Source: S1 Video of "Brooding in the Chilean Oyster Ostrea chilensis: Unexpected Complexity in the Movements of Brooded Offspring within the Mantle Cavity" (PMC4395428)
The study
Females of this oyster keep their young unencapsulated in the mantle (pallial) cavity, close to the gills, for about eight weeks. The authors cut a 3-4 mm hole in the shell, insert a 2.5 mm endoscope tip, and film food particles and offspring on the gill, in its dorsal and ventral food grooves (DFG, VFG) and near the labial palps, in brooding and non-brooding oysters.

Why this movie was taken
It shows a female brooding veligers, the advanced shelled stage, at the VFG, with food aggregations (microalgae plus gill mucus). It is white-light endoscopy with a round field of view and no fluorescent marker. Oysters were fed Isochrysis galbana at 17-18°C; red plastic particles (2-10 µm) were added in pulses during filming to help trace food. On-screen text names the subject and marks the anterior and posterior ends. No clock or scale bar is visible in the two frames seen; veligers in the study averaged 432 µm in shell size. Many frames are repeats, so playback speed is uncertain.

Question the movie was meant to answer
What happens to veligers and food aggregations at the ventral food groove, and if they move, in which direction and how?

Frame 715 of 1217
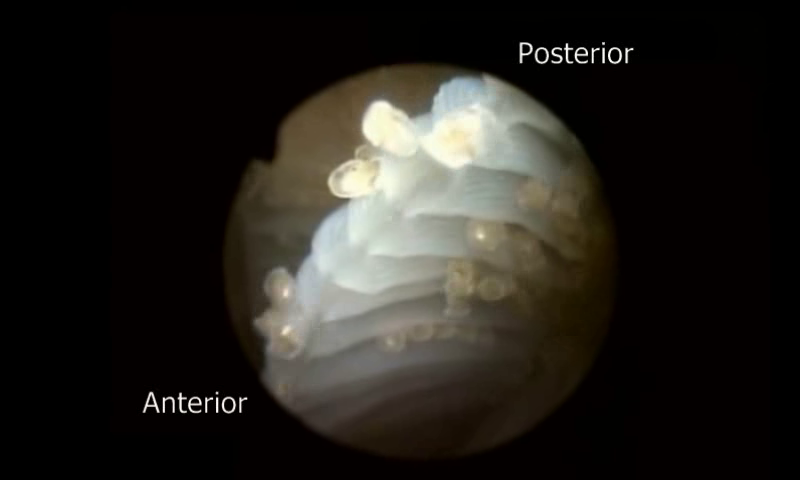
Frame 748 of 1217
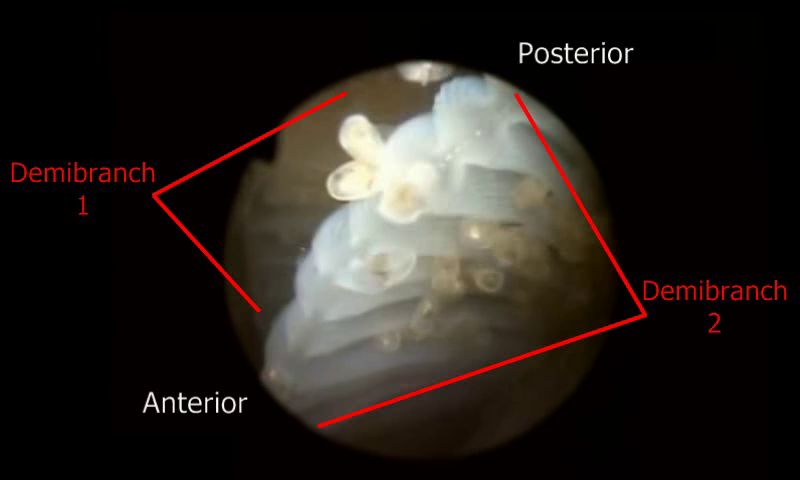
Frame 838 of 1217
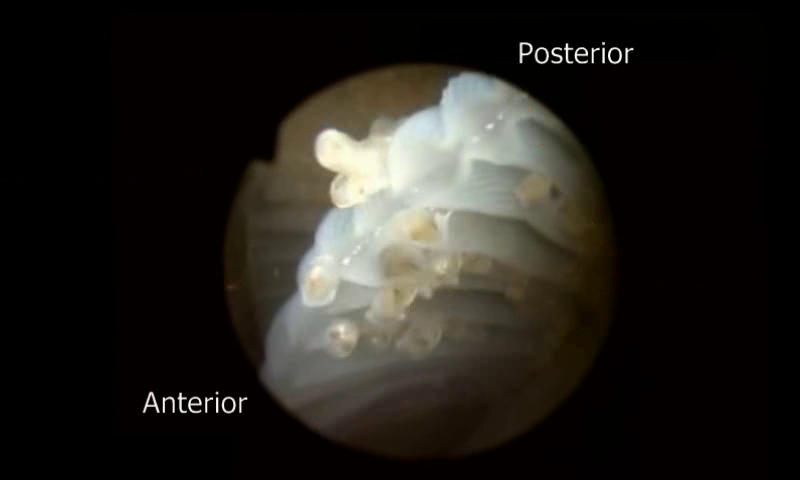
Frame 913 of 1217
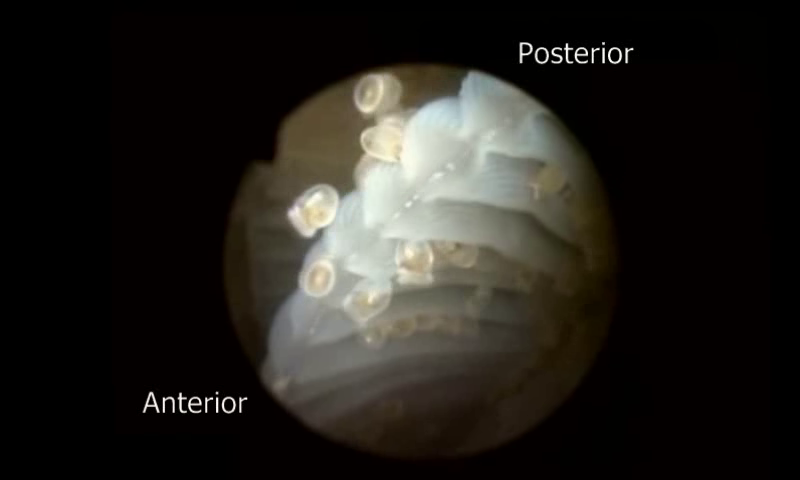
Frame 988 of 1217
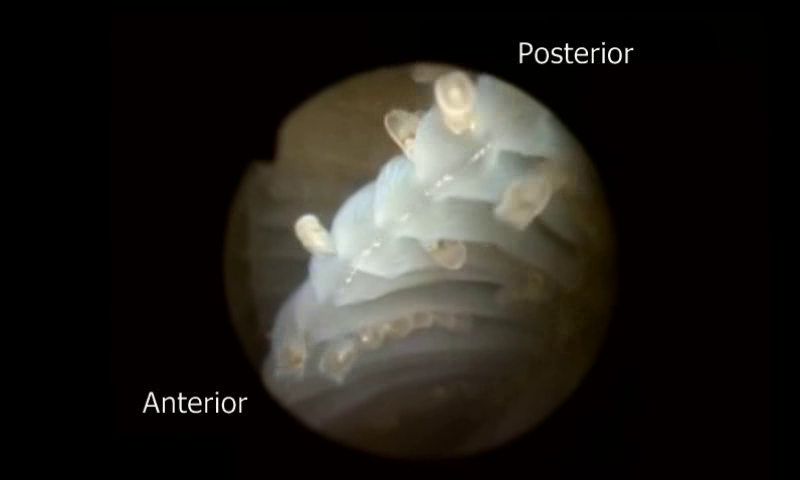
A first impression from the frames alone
Food cord passes a veliger jam: separate lanes for food and lodged brood at one gill edge. Seen: the labelled food runs anteriorly as a thin, nearly straight row of specks while two or more veligers stay stuck against the lobes just outside it. The row does not pile up behind them. Inference: the cord lies in or near the groove floor, while bodies several hundred micrometres long rest on the outer lip. A simple size difference could therefore keep maternal feeding going when brood blocks the margin. This is more specific than the statement that both food and veligers move anteriorly.

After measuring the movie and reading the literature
Food and young share one groove on gill
In one brooding oyster, food specks keep their pace past one young oyster stuck beside the gill's food groove, while three other young that were measured travel along the food line at close to the speed of the food, which does not support separate lanes.

The claim of separate lanes could not be tested in depth: the view is single and oblique, there is no stretch of this movie after frame 739 without the lodged veliger, and only one oyster appears to be shown at this site. Within those limits, the passage of food is real and the lanes are not supported.

A brooding Chilean oyster moves food along the edge of its gill in the ventral food groove, and carries her young along the same edge. I straightened the groove, registered each frame to the gill lobes and drew food movement as a kymograph. Between frames 838 and 988 specks move at 1.75 px per file frame just upstream of the lodged veliger, 1.65 beside it and 1.50 just beyond it. The decline continues smoothly to 1.25 downstream and looks like perspective, though I did not measure lobe spacing. Once the on-screen pointer is gone, speck counts are level from upstream to downstream (2.50, 2.28, 2.28, 2.33).

The jam is smaller than described: one veliger stays lodged, at least 40 px to the side of the cord, and the clump beside it moves on. Food passing something outside its path needs no special mechanism.

Three of three measured veligers on the groove line move within about 10% of local food speed: 1.15 against 1.15-1.25, 1.25 against 1.15-1.35, and 1.70 against 1.50-1.75. One of them crosses onto the food line and covers it inside the claimed window. They were chosen for lying on the line, and two fall mostly outside that window. Evidence the other way: template tracking gave slower veligers, 0.76-0.90, and one veliger on the outer flank ran faster than the food for a stretch (by eye). In S6 and later S8, apparently the same oyster, veligers also ride the groove line, by eye only. Part of S8 is the same footage as S1.

The best reading is one conveyor for the food and these three young, with one veliger at rest beside it. Whether they share cilia or mucus, or whether the cord runs beneath the young, is untested. A food clump in the crowded last stretch dipped to 1.18 where specks usually go 1.35, so mild slowing by crowding stays possible.

The paper already reports similar mean speeds for food and veligers in this groove and no change of food speed with brooding, and suggests that veliger traffic may reduce room for food. I opened Figs 1 and 6 only. What is left as new is the local passage past one lodged veliger, which is a small point. Maternal feeding was not measured, and absolute speeds are unavailable.

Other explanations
(1) First reader's size-sorted lanes: food on the groove floor, brood on the outer lip. For: the food row is about 5-8 px wide where measured, veligers are far larger, and the lodged one sits outside it; V1 and V2 are centred some 5-15 px outward of the cord. Against: 3 of 3 measured veligers overlap the food line and keep near its speed, and V2 crosses it. As a mechanism that separates the two, about 0.1. (2) Two levels on one path: the cord runs beneath veligers that ride above it, possibly without groove contact. Not excluded by any view; about 0.15. Long runs of V2 and V3 near food speed (70 frames or more) favour contact but do not prove it. (3) Crowding slows food (frames 1100-1216). The clump's drop largely follows the ordinary decline along s, but one segment (1.18 against 1.35) is lower; about 0.15, untested further. (4) The cord is a static highlight. Rejected: specks move at 1.2-1.8 px/frame while lobe edges stay still.

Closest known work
PMC4395428 (opened) is the nearest: same animal and movie; food and veligers move the same way in the VFG at similar mean speeds, and food speed is unchanged by brooding. Left as new: only the local detail that specks keep pace past one lodged veliger, and speeds of three veligers compared with food at the same place. Its reference 16, earlier O. chilensis endoscopy (veligers 141 um/s in the VFG, as quoted there), was not opened. Five searches gave nothing closer; PMC8790370 and PMC8561940 were seen as search hits only.

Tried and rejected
Template tracking of veligers gave V1 0.90, V2 0.81, V3 0.76 px/frame, against kymograph bands of 1.15, 1.25, 1.70; I trust the bands because the templates drifted as the animals rotated, and its lodged-veliger track moved away after about frame 1000, apparently onto a passing veliger. The first speed fit locked onto static lobe edges in several zones (values near 0) and was redone after subtracting the temporal median. The a check lateral search picked lobe edges downstream and was redone in a narrow window. My first version compared V3 with specks over too narrow a range of s; corrected here to 1.50-1.75. Not run: speeds in S6 and S8, lobe spacing for perspective, any lodged-veliger-absent control. Maternal ingestion and absolute speed cannot be measured here.

